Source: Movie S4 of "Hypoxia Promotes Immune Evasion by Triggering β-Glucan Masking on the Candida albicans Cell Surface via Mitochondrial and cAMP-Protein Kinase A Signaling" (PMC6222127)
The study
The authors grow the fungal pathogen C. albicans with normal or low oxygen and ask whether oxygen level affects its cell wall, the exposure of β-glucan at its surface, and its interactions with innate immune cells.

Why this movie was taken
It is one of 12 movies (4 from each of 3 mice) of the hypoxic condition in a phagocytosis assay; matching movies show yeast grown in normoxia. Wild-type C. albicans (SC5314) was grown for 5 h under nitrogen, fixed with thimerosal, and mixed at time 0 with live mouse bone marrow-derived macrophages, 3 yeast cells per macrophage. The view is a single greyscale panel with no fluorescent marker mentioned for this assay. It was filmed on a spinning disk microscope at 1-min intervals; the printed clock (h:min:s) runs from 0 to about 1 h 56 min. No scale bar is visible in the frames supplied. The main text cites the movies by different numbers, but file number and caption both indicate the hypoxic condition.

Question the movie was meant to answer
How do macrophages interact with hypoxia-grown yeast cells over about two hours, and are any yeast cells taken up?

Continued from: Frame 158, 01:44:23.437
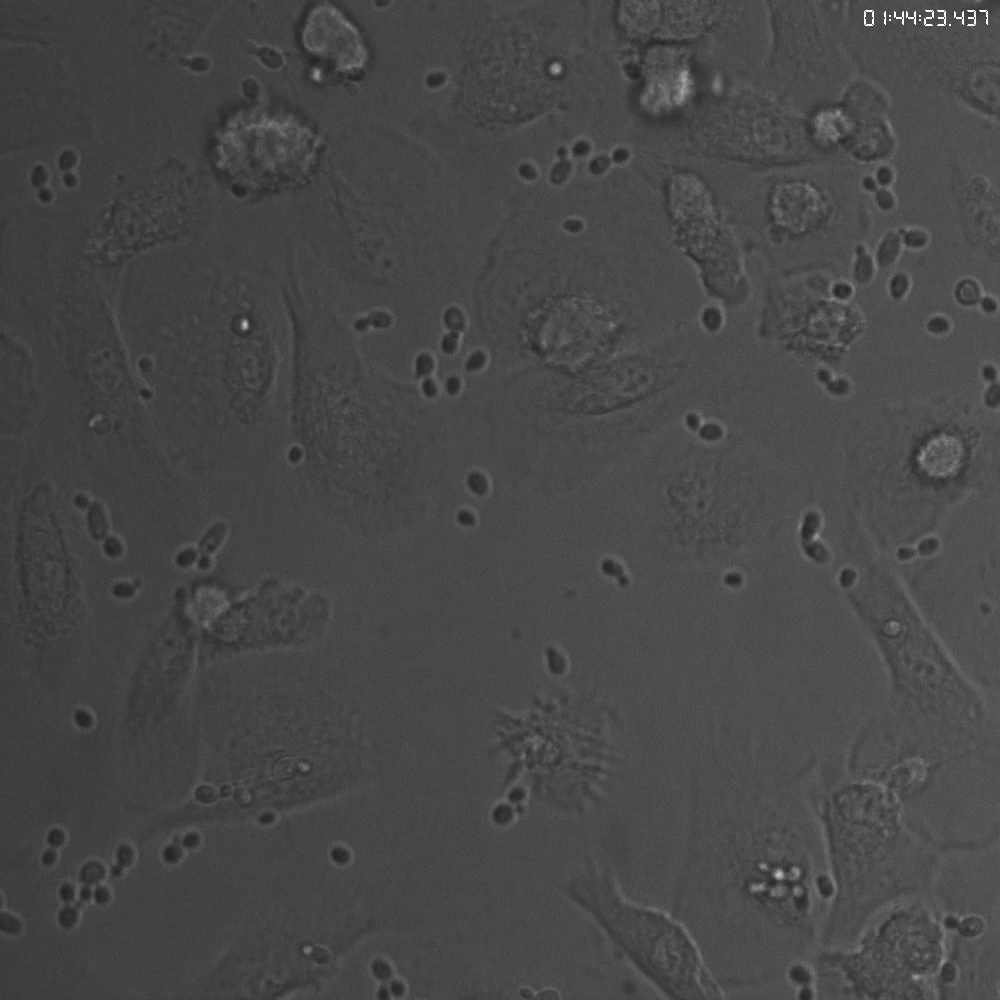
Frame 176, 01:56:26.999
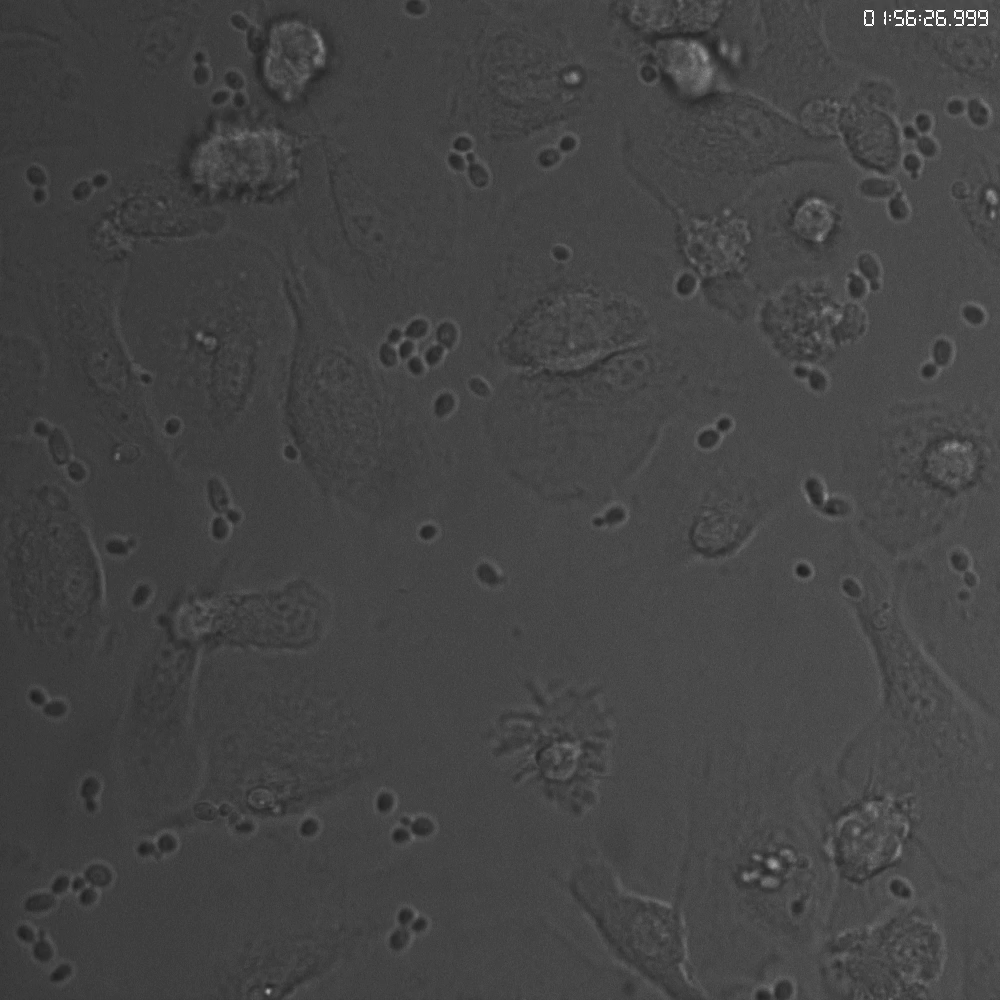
The macrophages end the two hours with a few probable uptake events, and no cup or phagosome closure is clearly resolved. The lower-right macrophage still holds its cluster beside the nucleus, with one darker yeast nearby. In the lower-left one, the older oval chain and the pale budded yeast draw together inside the margin as free clusters move past. Such long retention fits phagosomes or firmly bound yeast. The spindle-shaped macrophage keeps its yeast within its process, now farther from the nucleus, as expected of a phagosome that can move in both directions or of yeast carried by the reshaping cell.

At the upper right, the pale ring stays beside the compact macrophage's body until about 1 h 53. The body then shows a bright spot at the same side, so the yeast may have been drawn in or over it, but it can no longer be followed as a separate outline.

The elongated macrophage beside it reverses its spreading. Its body gathers into a ball over several minutes, probably through actomyosin contraction, leaving a retraction fibre; one yeast stays alongside without clear engulfment. The macrophage above the lower-right group rounds up too, then ruffles. The round macrophage at the upper left and a compact one at the upper right still have yeast at their surfaces, so prolonged attachment does not always become uptake.

Most yeast remain free. Whether hypoxic growth limits capture needs the normoxic movies.

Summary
Macrophages capture yeast by touching them, binding wall sugars through surface receptors and using actin to wrap membrane around them. Here the yeast are killed, so any active capture must come from the macrophages. Yeast settle quickly until about 30 to 45 min, after which the number visible on the dish is roughly steady. Throughout, the macrophages crawl, spread, contract and round up, often with no yeast attached, probably through shifts in actin growth, myosin tension and adhesion.

Uptake appears limited and uneven. The lower-right macrophage gathers budding yeast in at least three arrivals: two land at about 9 and 11 min and are beside the nucleus by 29 min, and a third pair joins the group at about 1 h 03, its mother changing before its bud. The group scatters, regroups and remains at 1 h 56, as expected of phagosomes moved along microtubules. The lower-left macrophage draws in a budding pair and a single yeast by 59 min, then another budding yeast by 1 h 29. A spindle-shaped macrophage at the right holds a yeast at its margin from about 57 min and has it inside the outline by about 1 h 36. Other yeast stay attached for long periods without clear entry, including those on the upper-left round macrophage and a pair on a compact upper-right one. Most yeast end free.

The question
The movie answers partly. Macrophages repeatedly meet hypoxia-grown yeast, and a few probably take them up, but most yeast are still free after two hours. Uptake is most probable in the lower-right macrophage, and likely in the lower-left and spindle-shaped ones, because yeast can be followed from outside to inside the outline and then stay with the cell. No cup or closure is resolved, so yeast bound on top remain possible. Some contacts last more than an hour without clear entry. In another study, a macrophage line engulfed 95% of live wild-type yeast within 15 min of contact (PMC3305454), so these contacts look slow, but cells, killing method and growth differ. The low uptake has two possible parts, few firm contacts and slow engulfment, and this movie shows signs of both. Whether hypoxia or masked β-glucan causes this cannot be judged without counts in the normoxic movies and a wall stain.

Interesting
1. One macrophage below the open gap, a fan with a tail at 29 min, becomes a sheet with radial folds by 1 h 29 and keeps them at 1 h 56 while its nucleus shifts. It may be contracting against fixed adhesions, or be stressed. The shape is certain, the cause is not. Actin and paxillin imaging, myosin inhibition and a viability dye would test this.

2. In budding yeast drawn in by the lower-right (56 min to 1 h 10) and lower-left (1 h 18 to 1 h 28) macrophages, the mother loses its dark outline before the bud does. A cup may close over the mother first and then advance over the bud, but focal height could do the same, and some bodies later switch between bright and dark, so confidence is low to moderate. Z-stacks with an outside-only yeast stain would separate these.

3. A yeast carried by the elongated upper-right macrophage disappears from its edge at about 1 h 35 as a pale ring appears on the neighbouring compact cell. It may have been handed from cell to cell, or only been bound to the first cell's surface and picked up by the second. Confidence is moderate that the yeast changed cells, low for how. Membrane labels of two colours and an outside-only stain would test this.

